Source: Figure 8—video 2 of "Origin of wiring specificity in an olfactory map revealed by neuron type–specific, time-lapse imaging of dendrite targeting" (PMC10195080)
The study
The authors label specific types of Drosophila olfactory projection neurons (PNs) and follow their dendrites in fixed pupal brains and in live brain explants, to learn how the adult antennal lobe map is first laid out.

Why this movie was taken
Embryonic-born PNs serve in both the larval and the adult olfactory circuits and reorganise their processes at metamorphosis. A wild-type brain was dissected 3 h after puparium formation (APF) and cultured for 23 h in medium containing 20-hydroxyecdysone. Split7-GAL4, which labels one embryonic-born PN (VA6 or VA2) at early pupal stages, drives membrane-targeted mCD8-GFP, shown in pseudo-colour yellow. Single panel, two-photon z-stacks (4 µm steps) every 20 min at room temperature. The clock (HH:mm:ss) counts time ex vivo. Labels in the first frame mark the cell body (asterisk), main process, larval-specific dendrites and the direction of the axon. Scale bar 10 µm.

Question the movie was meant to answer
How do the processes of an embryonic-born PN change during early metamorphosis, when, and in which parts of the cell?

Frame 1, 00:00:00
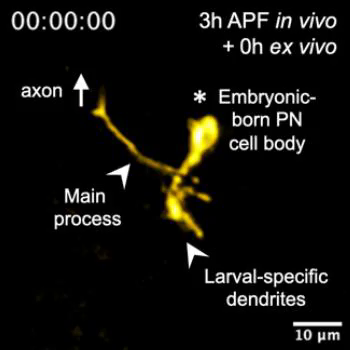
This embryonic-born projection neuron is a larval relay cell about to be rebuilt for the adult. In the larva, such a neuron collects odour input from olfactory receptor neuron terminals through dendrites in one larval antennal lobe glomerulus, and its axon carries the signal to the mushroom body calyx and lateral horn. Earlier work showed that at metamorphosis these neurons survive but prune larval branches and later regrow adult ones, with ecdysone acting through its receptor in the neuron itself. The 20-hydroxyecdysone in the medium should therefore supply the hormonal signal the explant would otherwise lack. The movie asks when the larval dendrites go, whether they retract or fragment, and where on the cell new dendrites arise.

At 3 h APF the neuron still has its larval layout. mCD8-GFP outlines the soma, a short neurite, and a compact dendritic tuft, thick at its core with a few stubby branches, hanging from the junction where the main process leaves toward the axon. That process is smooth and essentially unbranched, so no adult dendrites are evident. One bead of membrane looks detached beside the tuft; it could be early pruning, or a branch whose thin neck is too dim or poorly sampled between z-planes.

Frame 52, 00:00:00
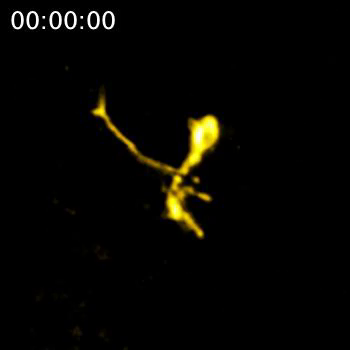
The neuron has not changed, because the clock still reads zero and this is the same 3 h APF state without its labels. The repeat therefore cannot tell us whether the bead beside the larval dendrites is a pruned fragment or a branch joined by an unseen neck.

One refinement to the baseline: the main process is smooth along most of its length, but it carries a short spur where it bends toward the axon. This could be a small side branch already present at the start, or just the process turning through the coarsely spaced z-planes. It should be counted as pre-existing when judging whether new dendrites later arise from this part of the cell.

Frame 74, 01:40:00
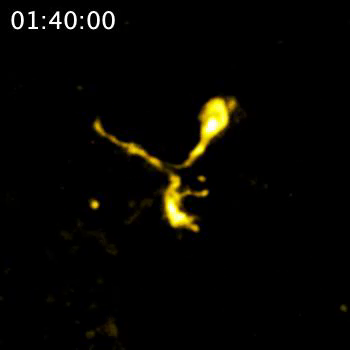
The neuron is starting to trim its larval dendrites, mainly by pulling in and thinning branches while the core stays intact. The longest terminal branch shortens gradually over 100 minutes. The side branch narrows to a thin stalk with a swollen tip, and fine twigs near the core are lost. In other remodelling Drosophila neurons, ecdysone signalling destabilises the branch cytoskeleton before dendrites are lost; something similar is probably beginning here, although no branch has clearly severed.

The bead beside the tuft keeps its place throughout, which fits a branch tip on an unresolved neck better than a drifting fragment, without excluding a stationary one.

The main process is becoming uneven, with a persistent swelling partway along it. This could be an early site of outgrowth or just redistributed membrane; there is no distinct new branch. The soma has moved away from the junction and its neurite has thinned, probably because the tissue is changing shape. The axon's disappearance beyond the bend is more likely a shift out of the imaged depth than axon pruning.

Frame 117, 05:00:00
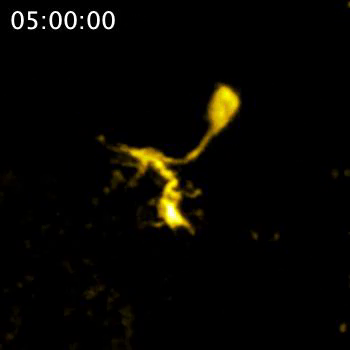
The neuron has begun growing a new set of dendrites from its main process before it has disposed of the larval ones, so regrowth and pruning overlap in time but occupy different parts of the cell. The process stays nearly smooth until about 02:40. It then thickens beside the junction by 03:20, becomes fuzzy, and by 04:20 carries distinct branches that fan out, with finer ones by 05:00. These are probably the first adult dendrites. Local actin-driven protrusion and membrane delivery would explain thickening before branching, but neither is labelled.

The larval core persists. Its side branch becomes dim and irregular, while fine twigs appear elsewhere on the tuft, so the larval dendrites are remodelling rather than simply shrinking.

The bead appears linked to the side branch by 03:20, so it was probably a branch tip. The earlier swelling faded before outgrowth began closer to the junction, which makes it a doubtful precursor.

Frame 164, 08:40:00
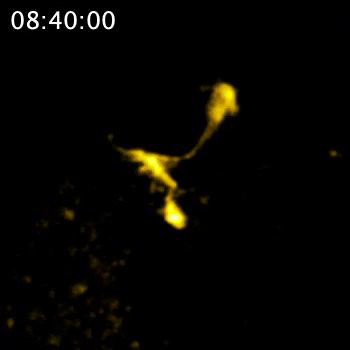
The neuron is now dismantling its larval dendrites by thinning their supply as well as stripping twigs. Twigs around the core have largely gone by 07:20, and the core rounds into a smooth bulb. The shaft feeding it narrows slowly after 06:40, then abruptly by 08:20, when it has about half its earlier brightness beside a still-bright core; a faint link remains at 08:40, so severing has not been shown. In other remodelling *Drosophila* neurons, cytoskeletal disassembly and local thinning of proximal dendrites precede severing (PMC9856751); something similar is probably happening here. The side branch breaks up into an apparently isolated bead by 08:00 and only a faint speck remains at 08:40, which suggests fragmentation, though dim necks could be missed.

The new dendrites have not simply kept expanding. Long, fine branches like those seen at 05:00 persist until about 07:20, then give way by 08:20 to a shorter, denser cluster at the junction, as expected if early branches are exploratory and turn over.

The soma carries small protrusions from 06:40. Its dimming and thinner neurite at 08:40 accompany a generally weaker signal, so they need not mean decline.

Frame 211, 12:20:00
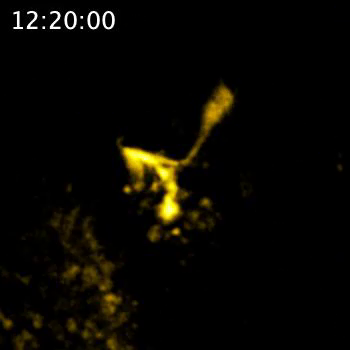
The neuron keeps whittling down its larval dendrites while rebuilding an adult arbor from the main process. The thin neck is not a steady step towards severing: it thickens by 09:20, narrows almost to a gap at 10:20, and has refilled by 10:40, staying broad afterwards. A shaft that swells and thins may be passing membrane along it, although coarse depth sampling could exaggerate the swings. The larval core becomes lumpy and elongated, rounds up by 11:00, and ends smaller and nearer the main process, so it is probably being drawn in and shedding membrane. The bead left where the side branch had been stays in place throughout. More beads gather around the core from 10:20, with a dim rounded patch by 12:00, as expected if twigs fragment; some could be unresolved twig tips, another cell's membrane or background, which also brightens. In other remodelling *Drosophila* neurons, glia or epidermal cells clear such debris, but none are labelled here.

New fine branches form a loose mesh beneath the process by 11:00. By 12:20 a denser fan emerges near its axonward end, so dendrite growth now extends well beyond the larval shaft. The soma's protrusions are gone by 09:40, making them transient.

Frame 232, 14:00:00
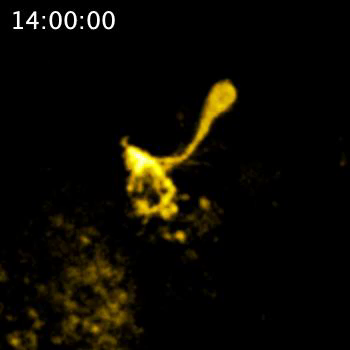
The neuron is now branching more than pruning, and its new growth is knitting into a compact arbor around what remains of the larval shaft. The axonward fan fills out along the main process. From 12:40 the terminal bulb, which I took for the shrinking larval core, extends side branches toward that fan. By 13:40 branches from both sources outline a ring with finer strands across it, and by 14:00 the bulb has dimmed and become several smaller lumps although the soma has not dimmed.

This revises the earlier view that the core was simply being drawn in: the shaft stays connected, so its membrane is probably being redistributed into branches, and part of it may be reused in the adult arbor. New dendrites overlying the old shaft in projection could look similar, and the ring need not be closed in depth.

The arbor is also being packed along a shorter stretch: the main process between junction and axonward bend now spans about 10 µm, against about 20 µm at 3 h APF. Tissue reshaping or tilt in depth probably contributes, so density alone overstates growth.

Several beads beyond the bulb persist, so if they are debris, clearance is slow. A faint fibre at the junction points toward a dim, cell-sized patch farther out and may belong to a neighbour, although the whole cell also brightens abruptly at 14:00.

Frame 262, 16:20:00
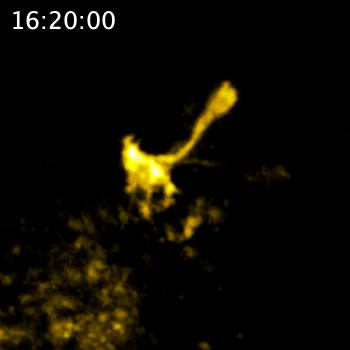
The neuron is concentrating its membrane in a dense arbor along the main process while the former larval shaft shrinks, so the balance has swung back toward removing or absorbing larval membrane. The ring I described as knitting together was transient: it opens on its axonward side by 14:40 and loses its far rim by 15:20, leaving a shorter stub. Meanwhile the axonward fan fills in, and by 15:40 it bears a fringe of short, parallel branches. A long twig at the shaft's end at 14:20 is mostly gone by 14:40, consistent with exploratory growth that found no stabilising contact.

The fine fibre beside the junction can be followed at 14:40 almost to the dim, cell-sized patch farther out, and it persists through 16:20. That makes it more likely a weakly labelled neighbour's primary neurite than a branch of this neuron. Detached beads beyond the stub are joined by an elongated clump by 15:40; debris gathered by phagocytes is possible, but phagocytes are unlabelled, and a neighbour's dendrites would look similar.

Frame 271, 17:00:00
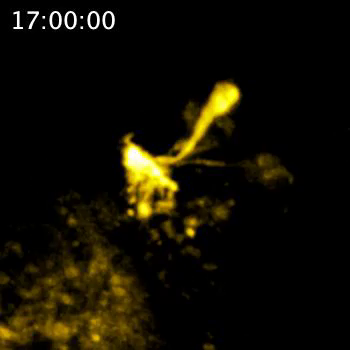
The neuron is elaborating its adult arbor in place, with branches reshaping at its free edge while the main process holds position. The gap between the axonward fan and the larval-derived stub stays open at 16:40, then is crossed by more fine strands by 17:00. The longest branch of the fringe swells into a rounded tip, with a small bead beside it. The tip could be membrane collecting in a growing or stalled branch, and the bead a fragment or a tip on an unresolved neck.

The patch at the far end of the fine fibre now looks like a cell body, so a second neuron is probably becoming labelled. Other dim bodies and neurites appear around the soma. Split7-GAL4 may be coming on weakly in nearby neurons; lineage labelling shows that this driver is active in eight PN types at some point in development (PMC7870145). The labelled neuron also brightens abruptly at 17:00, so better detection must account for part of this.

The elongated clump beyond the stub separates into rounder beads without clearing, as expected if it is debris still being broken down.

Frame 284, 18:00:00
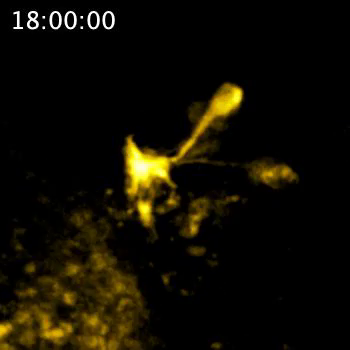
The neuron is thinning its larval-derived stub while pushing one adult branch outward, so loss and growth again occupy different parts of the cell. The stub is a blunt bar until 17:20, becomes narrow and uneven by 17:40, and at 18:00 is a short, tapered spike with faint lumps beyond it. The strands that had crossed the gap to the fan give way to a wider opening, so that bridging was also transient. The lumps could be fragments or remnants on dim necks, so severing is still unproven.

The swollen tip of the longest branch lengthens and sends out a fine filament by 18:00. This favours a growing branch over a stalled one, probably through actin-based protrusion, although the link back to the fan has dimmed.

The fine fibre now reaches the brighter neighbouring body almost continuously, strengthening the view that it belongs to another cell. The beads beyond the stub regroup without fading, and by 18:00 the clump has a strand directed away from the stub. Debris need not form a strand, so part of this clump may be another neuron's dendrites.

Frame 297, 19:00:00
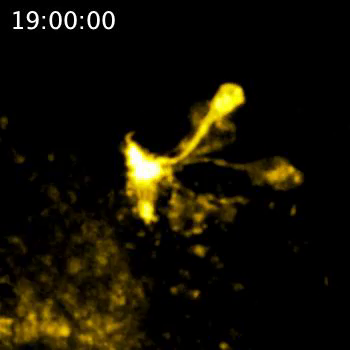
The neuron has now lost most of its larval-derived stub and is consolidating the adult arbor along the main process. The tapered spike shrinks by 18:20, and by 19:00 only dim, beaded strands extend from the junction. The arbor brightens over the same hour, so weaker detection cannot explain the loss.

The clump beyond the stub spreads into a loose mesh that about doubles in area between 18:40 and 19:00, while the neighbour's soma and neurite do not brighten. Debris being cleared should not gain labelled membrane, so the mesh is more likely to include another neuron's dendrites, perhaps mixed with debris, unless tissue has shifted in depth. It reaches toward the beaded strands on one side and outward beneath the neighbour's soma on the other.

The longest adult branch becomes better anchored: its fine filament is gone by 18:20, and from 18:40 parallel strands join its swollen end to the fan. The earlier reading of sustained outward growth was too strong, since the filament was a brief probe and the tip has not advanced.

The neighbour's neurite brightens along its length by 18:40, and dim cell bodies beside the soma show processes converging on the junction. Split7-GAL4 is probably strengthening in nearby neurons, although overall signal also rises.

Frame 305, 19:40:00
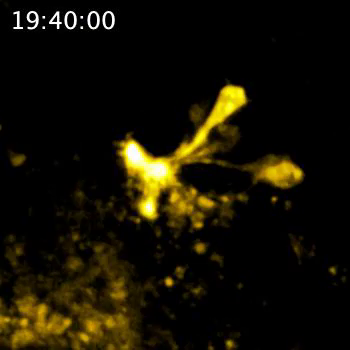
The neuron is sorting its adult arbor into denser clusters rather than enlarging it, as expected if branches are still being chosen and stabilised. The continuous mass along the main process resolves into two bright centres, one at the axonward end and one at the junction. The parallel strands behind the longest branch broaden and loop around a small gap at 19:20, then give way to a single stalk by 19:40. They may have bundled or partly retracted, so calling the branch better anchored was premature, though its swollen tip holds position. The axonward hook is replaced by short spikes, suggesting brief exploratory protrusions.

No distinct larval stub remains. The mesh beside the junction shows rounded gaps at 19:20 and looks lumpier by 19:40, but its part nearest the junction brightens, and its outer edge comes close to a faint second process leaving the neighbour's soma. Growing dendrites of that weakly labelled neighbour therefore fit better than debris alone; some lumps may still be larval fragments.

The soma tapers more gradually into a thicker neurite, perhaps through tissue reshaping. Dim neighbouring bodies persist, one ring-like at 19:20, as membrane-targeted GFP would outline a soma.

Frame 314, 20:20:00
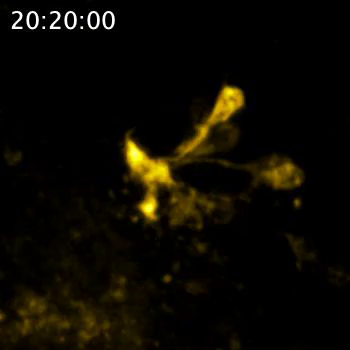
The neuron keeps its two dense dendrite clusters and the longest branch in place while reshaping the finer membrane around them, so the adult arbor's framework now looks more stable than its edges. The short spikes at the axonward end give way to one curved filament by 20:20, probably exploratory turnover. The longest branch keeps its swollen tip on a narrow stalk. A tapered process extends from the junction into the mesh at 20:00 and is only a blunt corner by 20:20: it may be a brief new branch, a last larval remnant or part of the neighbour's dendrites.

A curved process now joins the far side of the mesh to the neighbour's soma, which also sends its finer neurite to the junction. This makes the neighbour the likeliest source of much of the mesh, although contact in projection is not proof. Because the original soma, its arbor, the neighbour and the surrounding tissue all dim at 20:20, the mesh's fading is not evidence of clearance.

Another cell body beside the soma now shows a dark, nucleus-like centre and a neurite tapering to the junction, supporting its identity as another, weakly labelled neuron.

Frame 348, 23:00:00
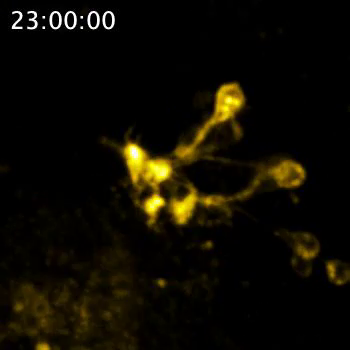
The adult arbor is separating into compact, branch-fringed clusters as neighbouring neurons become easier to see. The junction and axonward centres blur together around 21:00 and are distinct again by 23:00, and the longest branch remains as a third cluster, fringed with fine filaments. A faint axonward process appears by 22:00 and strengthens by 23:00, running to where the main process had bent hours earlier; it is probably the axon back in the imaged depth, though a new branch is possible.

The dim mesh beside the junction condenses into a distinct cluster by 21:40, its signal more than doubling from 20:20 while the main arbor brightens only slightly. Thin strands link it toward the junction, and the process to the neighbour's soma thickens by 23:00. This strongly favours the neighbour's dendrites over debris, and it shows the same passage from diffuse mesh to compact cluster in a second cell, though overlap in depth remains possible.

More ring-outlined somata appear farther out, and from about 22:00 one sends a thin process toward the neighbour's cluster, as expected if Split7-GAL4 is switching on in more neurons. This makes late growth harder to assign to the original cell.

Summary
An embryonic-born projection neuron relays odour input in the larva, then survives metamorphosis by exchanging larval dendrites for adult ones. Known work attributes the pruning to ecdysone acting through its receptor in the neuron; here 20-hydroxyecdysone was in the medium.

At 00:00 the neuron had a compact larval tuft and a nearly smooth main process. By 01:40 it was shortening and thinning larval branches. From about 03:20 the main process thickened next to the junction, and by 04:20–05:00 it carried distinct branches, probably the first adult dendrites. Early long branches gave way to a denser cluster by 08:20, and growth spread axonward by 12:20. The main process shortened in projection from about 20 to 10 µm by 14:00, which packs the arbor more tightly. The larval core lost twigs and shrank, re-branched briefly around 13:40–14:00, and was reduced to a stub by 16:20 and to faint strands by 19:00. The soma and neurite persisted throughout. By 23:00 the arbor had resolved into compact, fringed clusters, while neighbouring neurons had become visible, probably through wider Split7-GAL4 expression; this driver is active in eight PN types at some point in development (PMC7870145).

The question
The movie answers this partly. It clearly shows that new dendrites arise on the main process, close to the junction and on its axonward side, while larval dendrites remain: compare 00:00 with 05:00. Pruning and regrowth therefore overlap in time but begin in different parts of the cell, whereas earlier work described pruning first and re-extension afterwards (reviewed in PMC7870145). The larval shaft is much reduced at 16:20 and nearly gone by 19:00. How it goes is unresolved: shortening, thinning and beading suggest retraction plus some fragmentation, but no severing was seen, and some membrane may have been reused. Axon remodelling was not imaged, and by 23:00 neighbours' processes may contribute to the arbor. This is one cell, in culture.

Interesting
1. The larval shaft nearly pinched off at 10:20, refilled within 20 minutes, then branched toward new dendrites (12:40–14:00). Larval membrane might be recycled into the adult arbor. Confidence is low, because projection can mimic contact. Photoconverting membrane in the larval tuft and tracking it with finer z-steps would test this.

2. Diffuse branching became separate dense clusters (16:20 to 23:00). The neuron may stabilise branches at local contacts, perhaps with other PNs' dendrites. Clustering is clear, although neighbours' processes may add to it; the cause is a guess. Sparse single-cell labelling alongside a second marker for other PNs, with ablation of those partners, would test it.

3. A clump beside the junction, first read as debris, doubled in area by 19:00, was joined to a neighbour's soma by 20:00, and condensed into a bright cluster by 21:40. It is probably another PN's dendrites growing close to where larval dendrites had been, perhaps mixed with debris. Confidence is fairly high for the neighbour and low for any use of vacated space. Two-colour clones, a glial marker and blocking pruning with dominant-negative ecdysone receptor in the original neuron alone would separate these.

